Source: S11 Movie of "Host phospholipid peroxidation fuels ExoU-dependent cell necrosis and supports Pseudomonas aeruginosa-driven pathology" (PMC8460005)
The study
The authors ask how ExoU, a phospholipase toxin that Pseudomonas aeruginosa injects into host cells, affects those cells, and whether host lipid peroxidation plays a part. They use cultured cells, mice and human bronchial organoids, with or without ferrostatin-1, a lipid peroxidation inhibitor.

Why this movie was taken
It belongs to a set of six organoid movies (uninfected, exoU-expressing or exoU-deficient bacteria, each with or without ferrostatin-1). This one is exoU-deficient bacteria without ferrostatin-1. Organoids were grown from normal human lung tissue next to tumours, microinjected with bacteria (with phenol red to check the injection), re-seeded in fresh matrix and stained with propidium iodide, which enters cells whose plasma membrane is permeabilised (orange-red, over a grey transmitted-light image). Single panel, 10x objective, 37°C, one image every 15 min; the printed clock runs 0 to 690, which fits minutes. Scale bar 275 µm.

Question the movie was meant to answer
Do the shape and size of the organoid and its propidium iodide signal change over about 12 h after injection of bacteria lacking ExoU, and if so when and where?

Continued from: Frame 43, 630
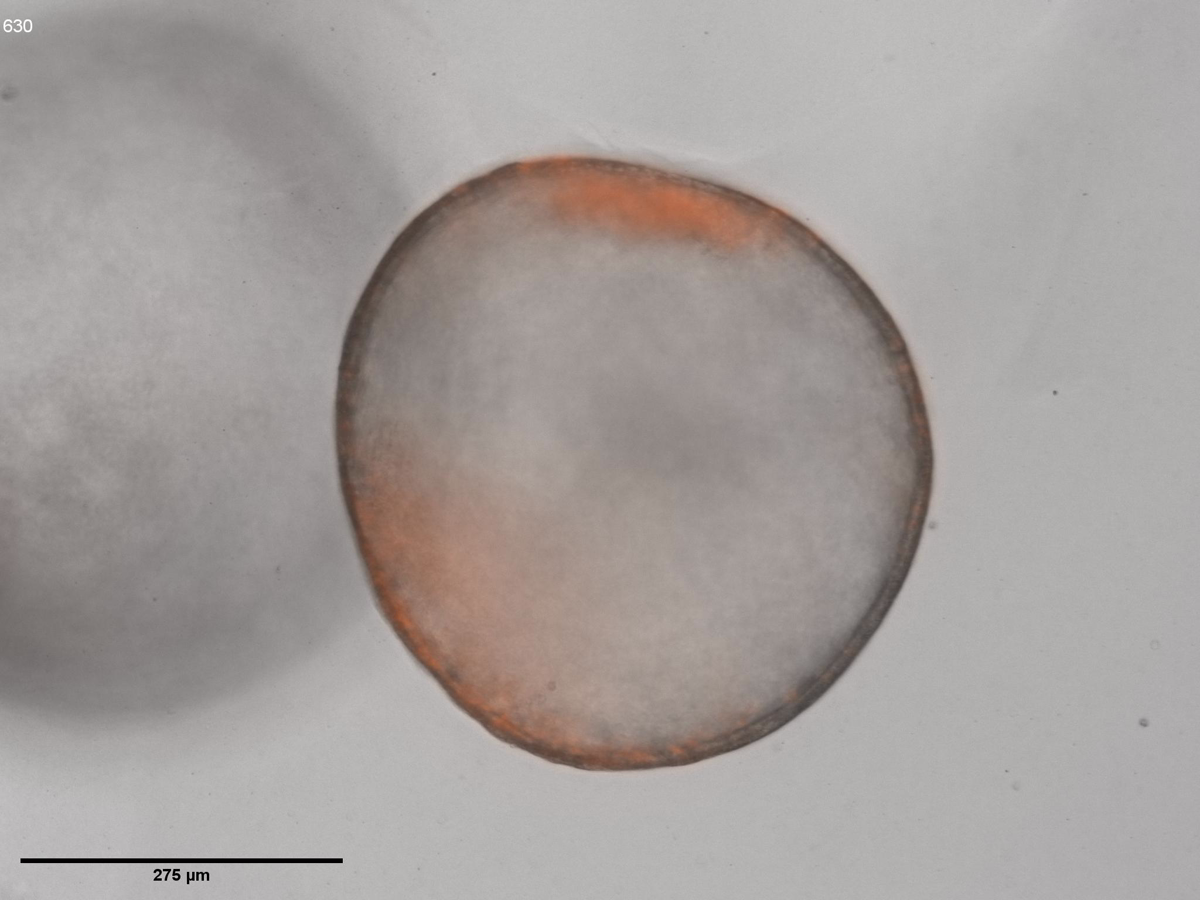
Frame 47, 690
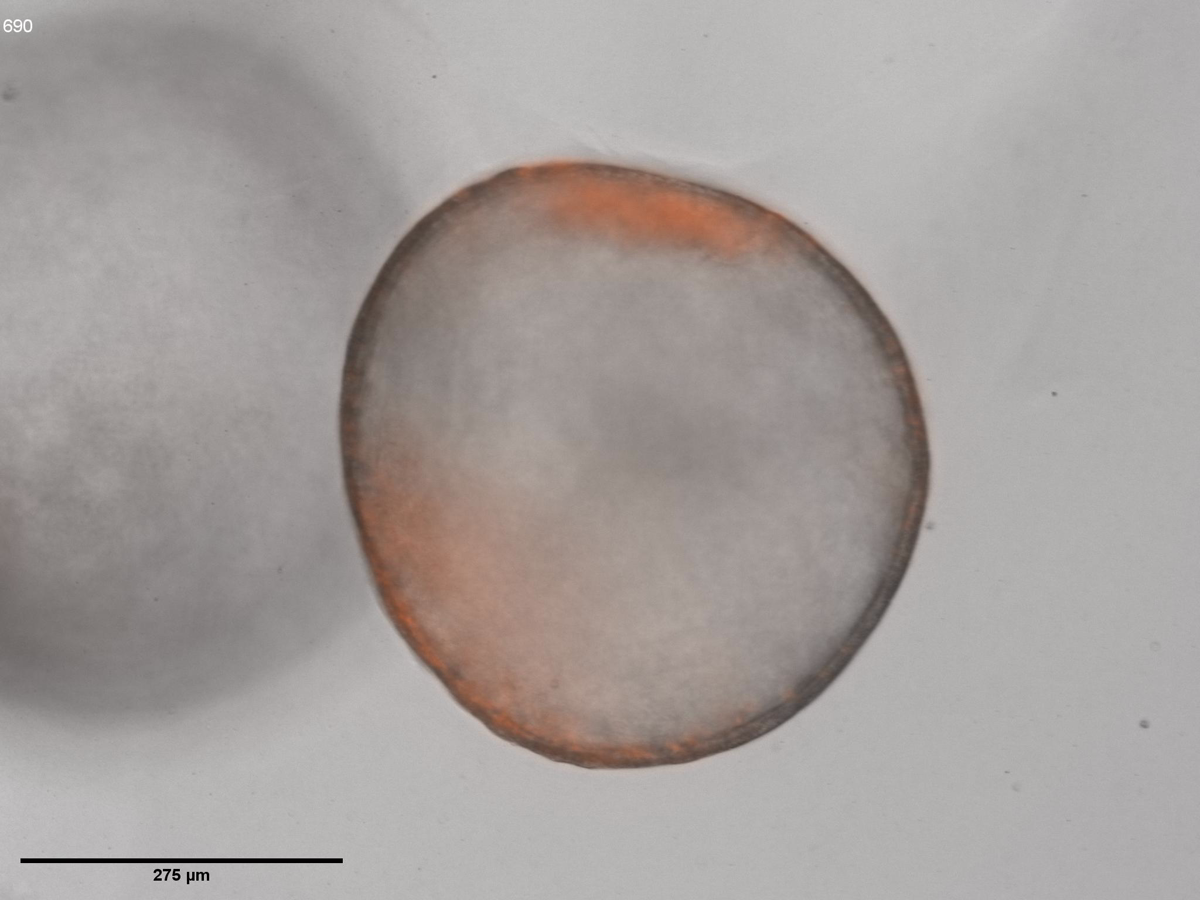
The epithelium ends the recording as a closed, inflated shell that is still slowly losing luminal fluid. It narrows by another 1–1.5% to about 505 by 520 µm, close to the earlier hourly pace. If depth followed, about 30% of its starting volume has gone, with no collapse. The lower-left stretch keeps its shallow kinks, now slightly sharper, perhaps where dead cells or slackening make the sheet uneven, but no gap is visible.

Propidium iodide still marks mainly the upper heap and lower-left region. About three quarters of its total rise came in the first three hours, and the rest accumulated slowly as the heap deepened toward the lumen and the haze strengthened; shrinkage continued steadily through that slow phase. Most of the epithelium therefore kept closed membranes despite injection of ExoU-deficient bacteria. Slow leakage or reduced secretion remains the likeliest cause of deflation. The uninfected organoid in this set lost only about 4% of its projected area over the same time, against about 21% here, but single organoids cannot establish that infection makes the difference.

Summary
The organoid is a hollow shell of human bronchial epithelium. Its cells hold fluid in a closed lumen, with injected bacteria expected to face their apical surfaces. At clock 0 it measured about 570 by 575 µm and already had permeabilised cells, mainly in a heap on the upper wall and along the lower-left wall. Propidium iodide rose there early, mostly in the heap within about 30 min. About three quarters of the total rise was over by clock 180, and the rest crept up to the end. Dye filling cells that were already dead could explain much of this, though some new death is possible.

The epithelium meanwhile shrank slowly and steadily, to about 540–550 by 550 µm at 360 and 505 by 520 µm at 690. If depth followed, about 30% of its volume was lost. It never visibly ruptured or collapsed. Slow leakage or reduced secretion probably drove the deflation, while most cells kept membranes closed to the dye.

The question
Yes, both changed. The organoid narrowed by 10–12%, more slowly in the first 90 min and then by about 8–10 µm every 90 min. It stayed rounded, with shallow lower-left kinks from roughly the middle of the recording. Propidium iodide rose mainly before 180, in the upper heap and lower-left region. Afterwards the heap deepened toward the lumen, the lower-left haze strengthened and the right-wall spots became a more continuous band, changes to which packing and focus may contribute.

The movie answers the descriptive question clearly for this organoid's in-focus outline, but only partly for its whole surface and depth. It cannot show whether bacteria caused the changes. In the companion movies the uninfected organoid lost about 4% of its projected area, against about 21% here, and its propidium iodide also rose slowly. With ExoU-deficient bacteria plus ferrostatin-1 the loss was about 9%. In the organoid given exoU-expressing bacteria, staining spread through a large part of the tissue after about clock 450, which this one never showed. Each is a single organoid, so replicates are needed.

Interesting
1. The epithelium deflated steadily long after most of the propidium iodide rise was over. Barrier or transport function may fail without lysis. The timing is clear, the cause unknown. Luminal fluorescent dextran would test leakage; forskolin swelling and CFTR inhibition would test secretion, in mock-injected and infected organoids.

2. Dead cells stayed in two fixed patches, and the heap moved inward with the wall. Neighbours may seal beneath dead cells that mucus or adhesion retains, or these may be injection scars. Retention is fairly sure, sealing a guess; similar stained patches in the uninfected organoid show that infection is not required for them. Live junction and mucus labels, fluorescent bacteria and mock injection would help.

3. The wall looked thicker as the lumen shrank, and nearby matrix particles followed it inward. Stretched epithelium may recoil while coupled to the gel, or contract actively. Particle movement is clear; thickening is less certain because of focus. Membrane-labelled 3D imaging, bead tracking, lumen puncture and myosin inhibition could separate these.

